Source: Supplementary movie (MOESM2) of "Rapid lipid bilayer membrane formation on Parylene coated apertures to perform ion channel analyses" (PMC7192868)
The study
The authors make silicon chips with a small Parylene-coated hole, form an artificial lipid bilayer across it, and test whether such membranes suit electrical recording from channel proteins. No living cells are used.

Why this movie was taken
It accompanies a side test of the lipids in a free-standing bilayer. By the text, the membrane was DPhPC:DOPC:DPPE (8:1:1) at 25°C, with either DPhPC or DPPE carrying the fluorescent dye Atto647N, for single-molecule tracking. The caption does not say which lipid is labelled here, or what supports the membrane. There is one greyscale panel; bright spots should be dye signal over a noisy background. Thin coloured lines appear in later frames; they are presumably software-drawn tracks of single spots, with no stated meaning for the colours. Axis numbers are probably camera pixels; no scale, clock or frame interval is given. The file has 1132 frames but only about 378 distinct images, so many frames repeat.

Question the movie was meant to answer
Do individual labelled lipids move within the free-standing bilayer, and if so, how?

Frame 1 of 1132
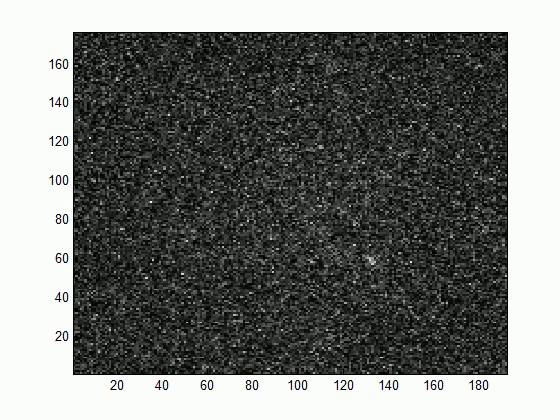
The system is an artificial lipid bilayer, two facing leaflets about 4–5 nm thick with water on both sides and no cells or proteins mentioned in this test. DPhPC, the main lipid, has methyl-branched chains that pack poorly and so keep the membrane fluid yet tight to ions, which is why it is favoured for channel recordings. DOPC's kinked unsaturated chains also favour fluidity; DPPE is saturated and would form a gel at 25°C on its own, but as a tenth of this mixture it probably stays dissolved. In a fluid bilayer, thermal collisions make each lipid swap places with its neighbours and wander randomly in the plane, while flipping between leaflets is rare. Atto647N on a few DPhPC or DPPE molecules makes that wandering visible, so the experiment asks whether single lipids roam freely, stay confined, drift together or stick.

At this moment labelled lipid is very sparse: one compact spot several pixels wide, right of and below centre, is the only convincing candidate, probably a single dye-lipid, though a small aggregate would look similar. The isolated bright pixels are most likely camera noise. The unlabelled membrane and its rim are invisible, no track is drawn, and one image cannot show motion.

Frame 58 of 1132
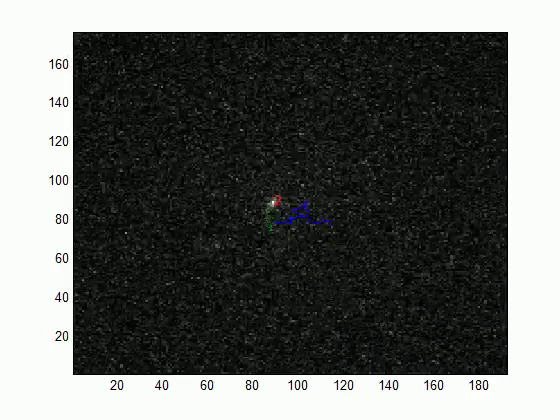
The labelled lipid is mobile: thermal collisions in a fluid leaflet are probably carrying it from neighbour to neighbour. Its drawn path first runs leftward, then climbs, doubles back and crosses itself before moving left again. The latest segment wanders mostly upward, ending at the bright spot. Such reversals suit a random walk better than steady flow or sticking.

The label changes from 1 to 2 after the spot goes dark for a couple of images and relights only a few axis units away, so this is probably the same lipid after its dye blinked, though a second molecule could have arrived. The spot in the first image had drifted about 7 units left when last seen, and tracking began some 20 units from there, so its identity with the tracked lipid is unproven.

Fainter lipids are visible too. One, well above and left of the first path, climbs about 25 units while the tracked lipid runs left. Another, below the path, stays within some 10 units over about a dozen images. These separate courses at the same moments already argue against the membrane flowing as one sheet. The darker background is probably contrast rescaling, not lost membrane.

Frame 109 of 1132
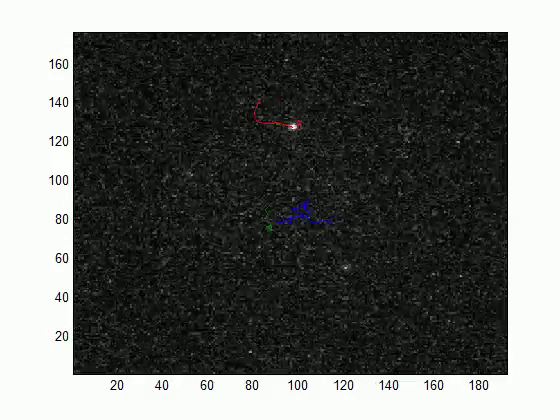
Individual labelled lipids keep moving, and not as one sheet. The lipid on the second path had gone dark by the next image examined, probably because its dye bleached or blinked, or because the lipid moved out of focus. The background then brightened, and it dimmed again when a bright spot returned, which supports contrast rescaling rather than a membrane change.

Several lipids glow together late in the interval. A third becomes tracked well above the old paths, first moving down and then turning right, by about 4, 7 and 9 axis units in successive images examined. Those steps are longer than most of the first lipid's; random steps vary in length, though a wrong link between molecules is also possible. A faint lipid below and right of the first path shows in most of these images and stays within about 5 units, slow or making small steps by chance. A brighter, untracked one shows for a few images just below the first path. Another dim one glows far to the left, between the levels of the first and third paths.

The third lipid runs right while the two faint ones hardly move, which is direct evidence against common drift and favours independent diffusion.

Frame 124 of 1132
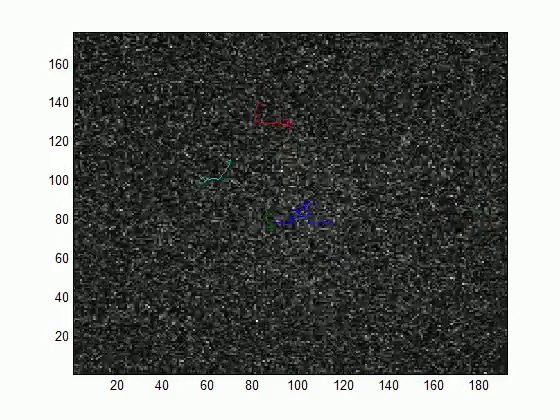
Several labelled lipids now diffuse at once, each on its own course, as expected where every molecule is jostled separately by its neighbours. The third lipid stopped running rightward and shuffled within a few axis units before going dark, which could be chance back-and-forth steps or brief trapping. A fourth became tracked well below and left of it while the third was still glowing, so they are different molecules; it is probably the dim lipid already seen there, now brighter. The fourth moved right in short steps, then turned upward and vanished. Both were lost abruptly while still visible, suggesting single dyes bleaching or blinking, though an unseen step out of focus is possible.

The faint lipid at lower right, which I suggested might be slow or trapped, wandered left by about 10 units, visible in almost every image examined, so lasting immobilisation now looks unlikely. Its leftward movement while the fourth lipid went right is strong evidence against shared drift. Another faint spot nearby edged right, but neither was tracked, and both are gone now.

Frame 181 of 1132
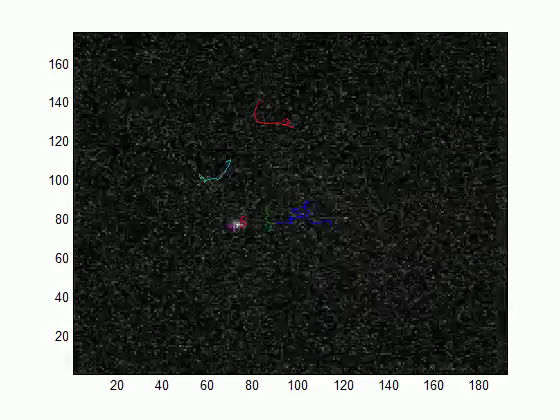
Fluorescent lipid is nearly absent for most of this interval, then one bright molecule appears and begins to wander. Only faint, untracked spots come and go in the quiet stretch. One shows above the third path; later another, below the fourth, stays within about 5 axis units over several successive images. The old paths do not grow, so none of the tracked lipids was picked up again under its old track.

The new bright spot sits just left of the second path, and a short, bunched path covering only several units surrounds it. It was drawn over only the last few images, so its small extent is not evidence of trapping. The faint lipid below the fourth path was last seen about 10 units to the left a few images earlier, so the new spot may be that molecule, now in focus or out of a dark state. It could also be the second lipid, whose loss would then have been blinking rather than permanent bleaching, or a fresh arrival. The background dims again with its arrival, fitting contrast rescaling.

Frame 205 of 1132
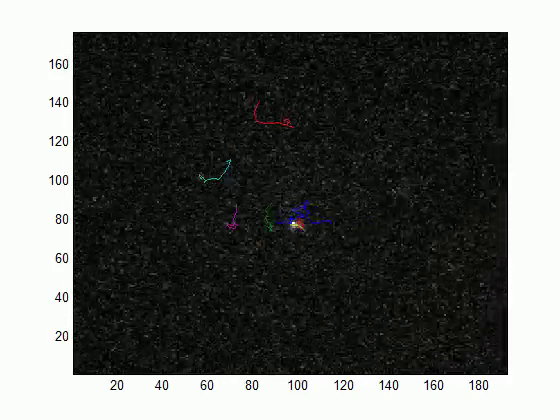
The fifth lipid breaks out of its small patch, confirming that the bunched path was not lasting confinement. After shuffling within a few axis units it moves upward by about eight, then is lost while still bright, again suggesting bleaching or blinking rather than slow fading. The mark beside it travelled with the spot, so part of what I called its path last time was the tracking label. A switch from back-and-forth steps to a longer excursion is expected of a random walk, without any barrier opening or directed force.

A fainter lipid below and left is already glowing while the fifth still shines, so it is a different molecule. It stays visible for several images after the fifth is lost and wanders upward by about 10 units before vanishing, untracked.

A sixth bright lipid next appears at the lower edge of the first path and has shifted slightly left. Crossing old ground does not make it the first lipid: in a fluid leaflet different molecules can pass through the same area. Its track is too short to judge its motion.

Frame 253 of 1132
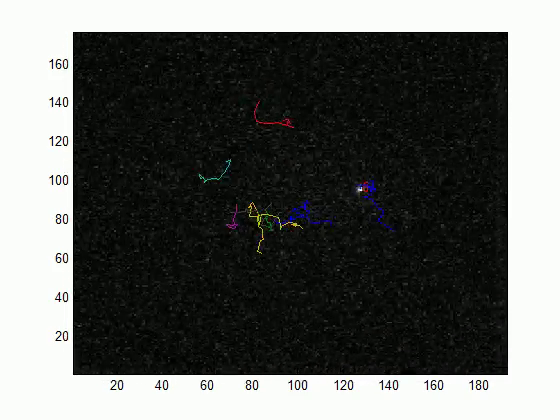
Labelled lipids now make their longest excursions so far, as expected of a fluid leaflet where nothing fences them in. The sixth lipid wanders left through the area crossed by the first and second paths, loops up and back, then turns steeply down before its signal fades out. A seventh shines beside the fifth path before the sixth is gone, so these are two molecules rather than one identity exchanged by the tracker. It shifts about twenty axis units right and is lost; no path is left for it.

An eighth lipid enters view far to the right, untracked and faint at first, and covers more than 40 units in all, first leftward and then up and left. It finally shuffles within several units, still bright. Long and short displacements in one track fit a random walk, though brief trapping cannot be excluded. The seventh's rightward shift overlaps the eighth's leftward run, again arguing against shared flow.

A broad, untracked spot as bright as the tracked ones also appears below the first path, goes dark for a few images and shines again a few units away, while the eighth lipid stays lit elsewhere. Blinking of one dye would explain this, with motion blur or defocus for the breadth; a small aggregate is less likely but possible.

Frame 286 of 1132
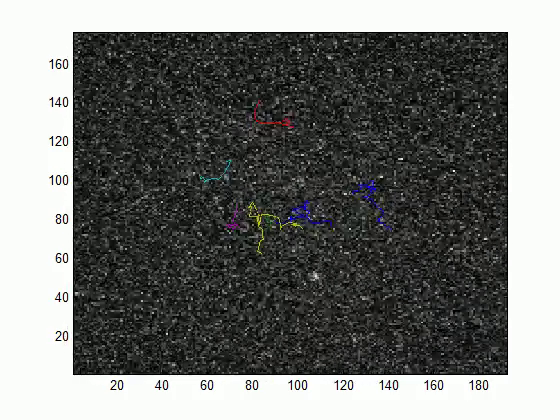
The eighth labelled lipid goes dark almost at once, and the membrane then shows no convincing single-molecule signal for most of this interval. Its path gained only a few pixels, leftward and slightly down, before the bright spot disappeared within a couple of distinct images. Such an abrupt loss again suggests one dye bleaching or blinking, though a move out of focus is possible. No old path grows afterwards, so no lipid was picked up again under its old track. The silence reports missing fluorescence, not halted diffusion: the unlabelled lipids are probably still exchanging places unseen.

A new, fairly broad spot has just appeared well below the first path, untracked so far. It stands out only modestly against noise brightened by contrast rescaling, so it is probably dimmer than the eighth lipid was, perhaps because it is defocused, smeared by motion or emitting for only part of the exposure. One appearance cannot show how it moves.

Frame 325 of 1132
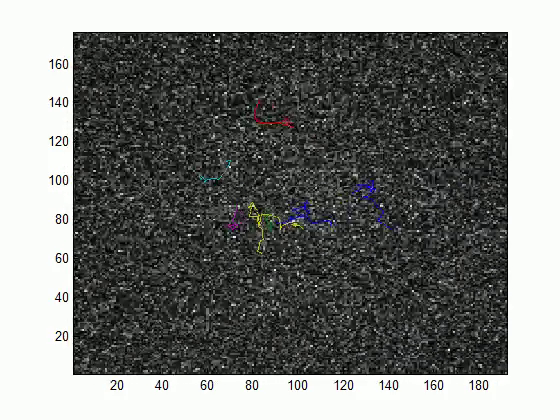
The dim labelled lipid that had just appeared below the first path is also mobile, and shows in most of the images examined, so it is probably one molecule. It moves several axis units left and down, edges back right, then wanders left again, ending almost 20 units from where it began. That reversal suits thermal wandering better than sticking, although over so short a time chance or a slow drift cannot be excluded.

Its signal sinks to a barely visible smudge, then recovers almost fully for one image shortly before it is lost. A single dye normally bleaches in one step, and an aggregate losing dyes one by one would not regain its brightness. The lipid was therefore probably drifting in and out of focus, perhaps where the membrane bows, or was blurred in some exposures by its own motion; partial blinking could do the same.

No path was drawn for it and no old path grew, so the tracks probably favour brighter molecules and undercount the moving ones. By the end no convincing labelled lipid remains above the noise.

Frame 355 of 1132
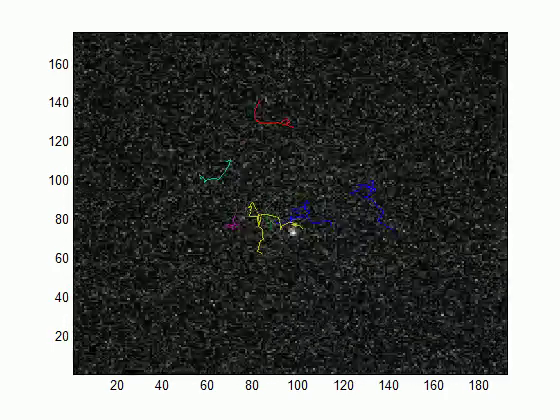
The membrane stays almost without labelled lipid for the interval. One clear, broad spot flashes in a single image below the sixth path, close to where the last dim lipid was lost, so it may be that lipid briefly back in focus. Then one bright molecule lights up within a couple of images, at the start of the sixth lipid's path. So abrupt an onset inside the field suggests a dye leaving a dark state, or a lipid stepping quickly into focus. The background dims as it arrives, again fitting contrast rescaling.

It is probably not the sixth lipid, which faded well down and to the left, but after so long a dark gap a molecule could have wandered back. No path grew, so its motion is still unknown.

Most tracks, and now this spot, lie around the middle of the field. That probably marks where the membrane is best lit or in focus, rather than a place that attracts or traps lipids, since tracked molecules there have moved freely through one another's paths.

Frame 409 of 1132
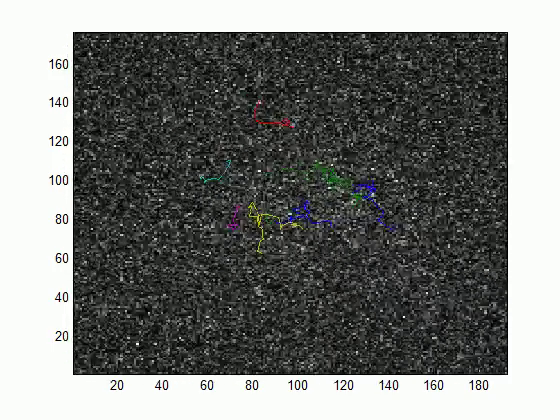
A ninth labelled lipid draws the widest net path so far, over 40 axis units, before its signal is lost. It first runs about 24 units right within a few images, continues right and down, turns back left, then moves right and down again to the edge of the eighth path. Its path becomes densely bunched midway, so a directional run gave way to repeated reversals. A random walk in a fluid leaflet can produce both; brief slowing is possible, but the lipid then left the patch, arguing against a lasting trap.

The spot that lit up last time weakened, vanished and left no path. The ninth lipid appeared about 30 units up and left of it, so it is probably another molecule, though one long unlinked move is possible.

The ninth's spot looks fainter and at times more diffuse before it vanishes, so defocus or motion blur may have contributed alongside bleaching or blinking. As it fades, another lipid glows briefly to the right of the eighth path. A faint, untracked spot now shows well below the older paths, too brief to judge.

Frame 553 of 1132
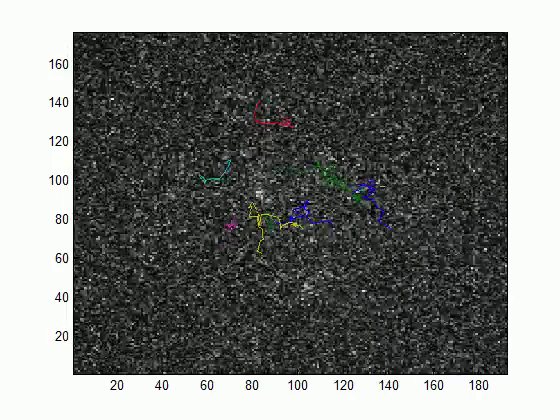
Labelled lipids go on wandering in the membrane, but too dimly for the tracker: no path is added or lengthened over this interval, the longest without tracking since the first path was drawn. Several can nevertheless be followed by eye. One, near the end of the ninth path and perhaps the ninth lipid itself, climbs about 20 axis units over more than a dozen images. Over the same stretch another moves back and forth just beyond the right end of the eighth path, staying in view for some thirty images without leaving a region roughly 15 units across. A third moves right from beside the fifth path across the top of the sixth.

Later a lipid well below the first path shuffles within some 10 units. Another then runs about 25 units right along the ninth path's course before reversing slightly. Two broad spots glow together at the end, one just above the sixth path and one far below it.

Some wander far and others little, as random walks do, and neighbours move differently at the same time, so the lull in tracking reflects weak signal rather than halted lipids. Defocus, blur from the lipids' own motion and dim dyes are likely reasons.

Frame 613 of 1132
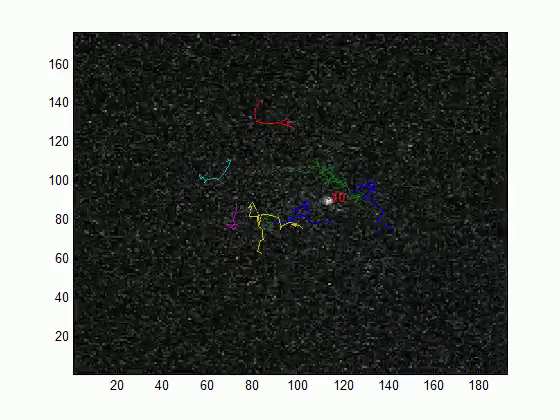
Dim labelled lipids keep wandering untracked for most of this interval, and then a tenth becomes bright enough for the tracker. Both broad spots fade early. A sharper one shows to the right of the eighth path for several images, shifting up and then right by about 10 axis units before it is lost. Another wanders below the first path for about ten images and ends somewhat left of where it began.

A compact spot then appears just below the start of the first path and stays within a few units over about seven images, slow or balancing its steps by chance. The tenth lipid next shines about 16 units above it, well beyond the usual step of some 4 units. It could be the same molecule, but no drawn path links them and a second one coming into view is at least as likely. Its own motion is still unknown. Its brightness shows that usable dye remains, so bleaching had not exhausted the label during the lull.

The background dims sharply as the tenth lights up, again fitting contrast rescaling.

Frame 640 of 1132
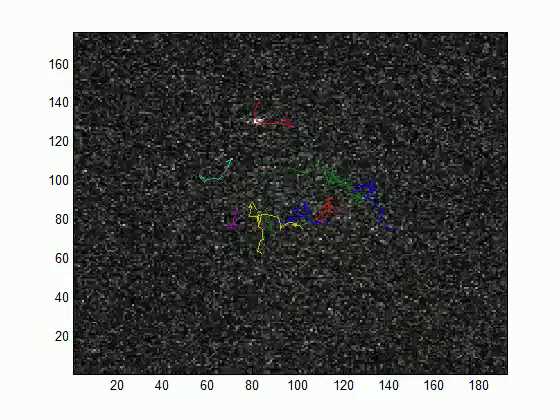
The tenth labelled lipid now proves mobile, zigzagging about 10 axis units down and slightly left until its path nearly reaches the start of the first path. This brings it back toward the compact spot seen before it was tracked, so one molecule covering that distance is plausible, though still unproven. Its tight reversals suit a random walk over a short observation, and its net progress argues against sticking. Its signal weakens over the last few images before it is lost, so movement out of focus or blur may have contributed alongside bleaching or blinking.

Another lipid then wanders around the third path, visible in most images and first seen while the tenth is still faintly lit, so it is a separate molecule. It starts as a faint spot beside that path's upper end, drops below and left, shifts slightly right, and finally shines brightly at the path's corner. The reversal fits diffusion, and the changing sharpness suggests that focus or motion during the exposure varied. Substitution by another dye is possible without a drawn track. The third lipid's path has not grown, so the shared ground does not establish identity.

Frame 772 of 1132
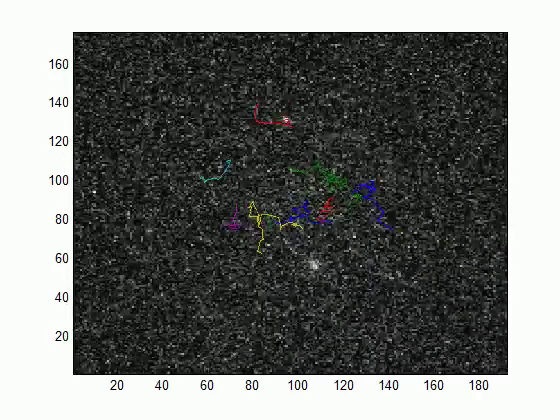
Labelled lipids keep lighting up in the bilayer, and most stay close to where they appear this time. The molecule at the third path's corner slips back left and goes dark. Two faint lipids then glow together for about ten images, one at the lower end of the eighth path and one between the fourth and fifth paths. Each stays within about 5 axis units: unusually tight, so brief slowing is possible, but a few such stretches are expected by chance among many random walks.

The eleventh tracked lipid lights up after a dark gap within a few units of the second of these, so it may be the same molecule. Its label follows it about 10 units right and back again, although no lasting path is drawn. Next a dye on the eighth path shines brilliantly in a single image, perhaps a fast or blinking molecule, and a broad spot flashes above the first path.

Finally a faint lipid above and right of the third path wanders left and down, brightening as it nears that path's right end. A second, broader one glows well below the first path. Continued lighting-up argues against exhausted dye.

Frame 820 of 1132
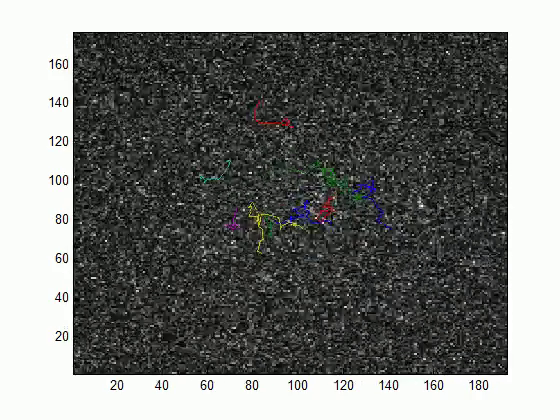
Two labelled lipids are seen moving at once in different parts of the membrane. The one below the first path shifts about 8 axis units right and slightly down, becoming smaller and sharper, so its earlier breadth fits motion blur or defocus. Meanwhile the one at the third path's right end steps down and right, then back up, and is lost only after several images.

A weak spot next shows about 20 units to the right of where the lower lipid vanished and stays within a few units for several images. It could be the same lipid after a long excursion, but that distance is well beyond the usual step, so another molecule is more likely.

After a short dark gap a lipid reappears just beyond the third path's right end. It wanders there over about ten images, then moves down and right, shines brightly and goes dark. It is probably the earlier one, dimmed by blinking or defocus, though substitution is possible. A faint lipid to the right of the eighth path overlaps the last of this.

No path is added. The background dims again with the late bright spot, fitting contrast rescaling.

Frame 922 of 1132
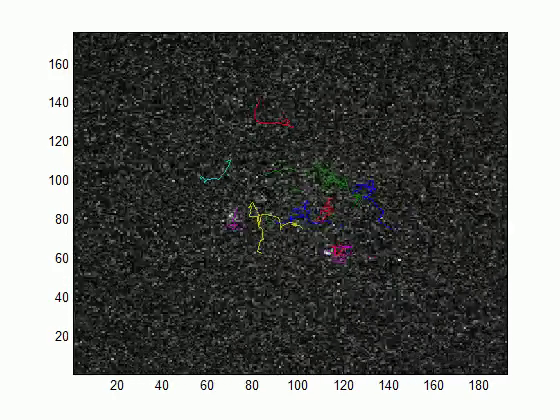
Two labelled lipids now wander side by side in time but in opposite senses, which again favours independent thermal diffusion over shared flow. Early on, the faint molecule to the right of the eighth path moves about 11 axis units toward it and shines brightly before going dark. At the same time one above the ninth path and one below the sixth both drift right.

The tracker then stays silent, but lipids do not vanish. One flashes well below the first path, another briefly beyond the third path's right side, and a third returns repeatedly to a patch to the right of and below the first path's start.

The twelfth tracked lipid appears in that patch, so it is probably the same molecule made brighter by better focus. It shuffles and then moves left, about 10 units in all, still bright. Its bunched path suits repeated reversals, although the tracking label hides part of it and brief confinement cannot be excluded. Over the same images a faint, untracked lipid starts left of the fifth path, steps right and then climbs along it, visible almost throughout, so it is probably one molecule moving while the twelfth goes the other way.

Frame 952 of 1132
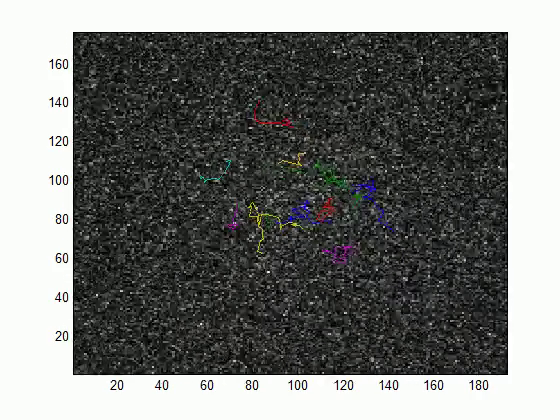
A thirteenth labelled lipid makes a fast, short-lived excursion, probably by ordinary thermal diffusion. It steps left, drops about 6 pixels, then runs roughly 9 pixels left and is lost, all within a few distinct images. It moves left beside the stretch where the ninth lipid ran right, which argues against a steady local current. Its spot is so bright that the background rescales almost to black, so it may be unusually well focused or slow during that exposure. A multi-dye aggregate is possible, but its abrupt loss fits one dye bleaching or blinking better.

Earlier, the twelfth lipid goes dark. With its label gone, its path proves to be open loops about 15 pixels wide, weakening the case for tight confinement. The molecule on the fifth path probably shifts about 8 pixels up before vanishing, though no track links the two positions. A lull without convincing signal follows.

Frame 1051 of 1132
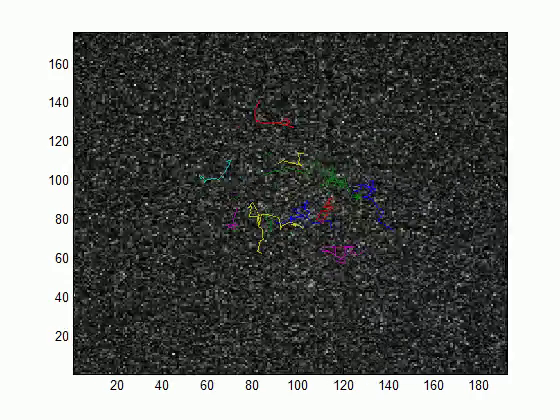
Labelled lipid is not tracked through this interval, yet one part of the membrane, below the first and twelfth paths, keeps producing a broad spot. It appears below the first path and wanders within about 10 axis units for more than a dozen images, at times as bright as tracked lipids. After a dark gap it shows again at the same place and moves right and up toward the twelfth path in short, successive steps. It is next seen about 25 units to the left after another gap, stays there for several images, and finally edges right again.

The continuous stretches look like single molecules diffusing, with reversals that argue against a fixed defect or steady drift. The leftward jump falls in a dark gap, so there a second lipid is at least as likely. The diffuse outline again suggests defocus or motion during the exposure.

Meanwhile a faint lipid wanders beyond the third path's right side for about ten images. Later one at the twelfth path's right end glows together with one just below that path, so two lipids are certainly present then. No path grows, so the tracker again misses lipids that plainly move.

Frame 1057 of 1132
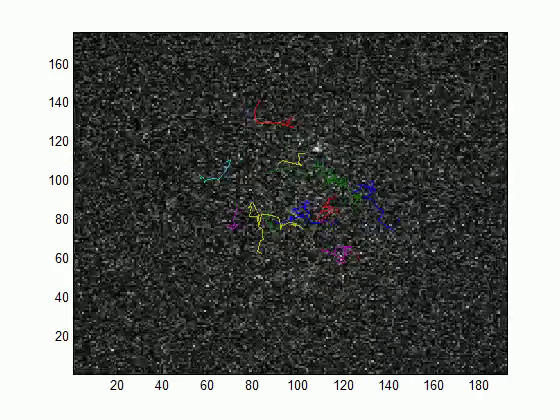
A different labelled lipid lights up in the upper membrane and probably makes a short diffusive move. It first appears as a broad, weak spot between the thirteenth path's right end and the ninth path. It then shines as a smaller, sharper spot about 7 pixels higher, before edging back down by a pixel or two and broadening slightly. If it is one molecule, most of the displacement came first and a small step back followed. That fits thermal wandering, but there are too few positions to rule out chance or substitution. The changing sharpness suggests that its focus, or its motion during the exposure, varied.

The faint lipid below fades towards the noise. A hint of its spot seems to remain as the upper one appears about 65 pixels away, making them probably separate molecules. No path grows, and the new spot lies nearer the thirteenth lipid's start than its end, so nothing shows it is that lipid returning.

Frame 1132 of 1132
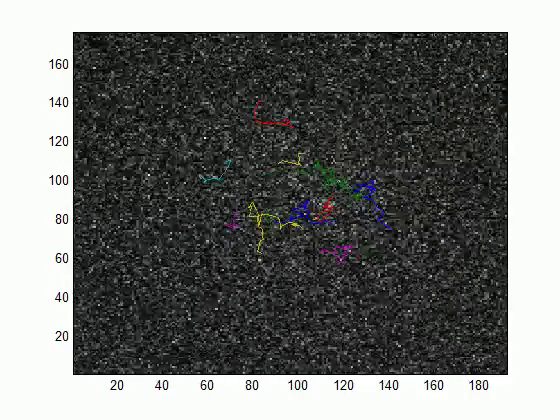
The labelled lipids end the movie almost silent. The upper molecule shifts slightly right and goes dark, one broad spot flashes in a single image below the first path, and then no convincing lipid shows for nearly the whole interval. A slight brightening beside the tenth lipid's path in the last image is close to the noise. Bleaching, blinking and defocus could all explain the quiet, and earlier lulls ended with new bright molecules, so exhausted dye is not established. Unlabelled lipids are probably still exchanging places unseen.

Taken together, the lipids behave as independent random walkers. Over all spots that could be followed, the brighter ones' mean squared displacement rises in near proportion to the time elapsed, by about 22 squared axis units per image examined. Successive steps are nearly uncorrelated, and two lipids seen at once do not step together. That is what thermal diffusion in a fluid membrane predicts, and no spot stays fixed as an immobile lipid would. Short tracks cannot exclude brief trapping or a small drift, and very long steps may be missed. Without a scale or frame interval there is no diffusion coefficient, nor can the movie say whether labelled DPhPC and DPPE differ.

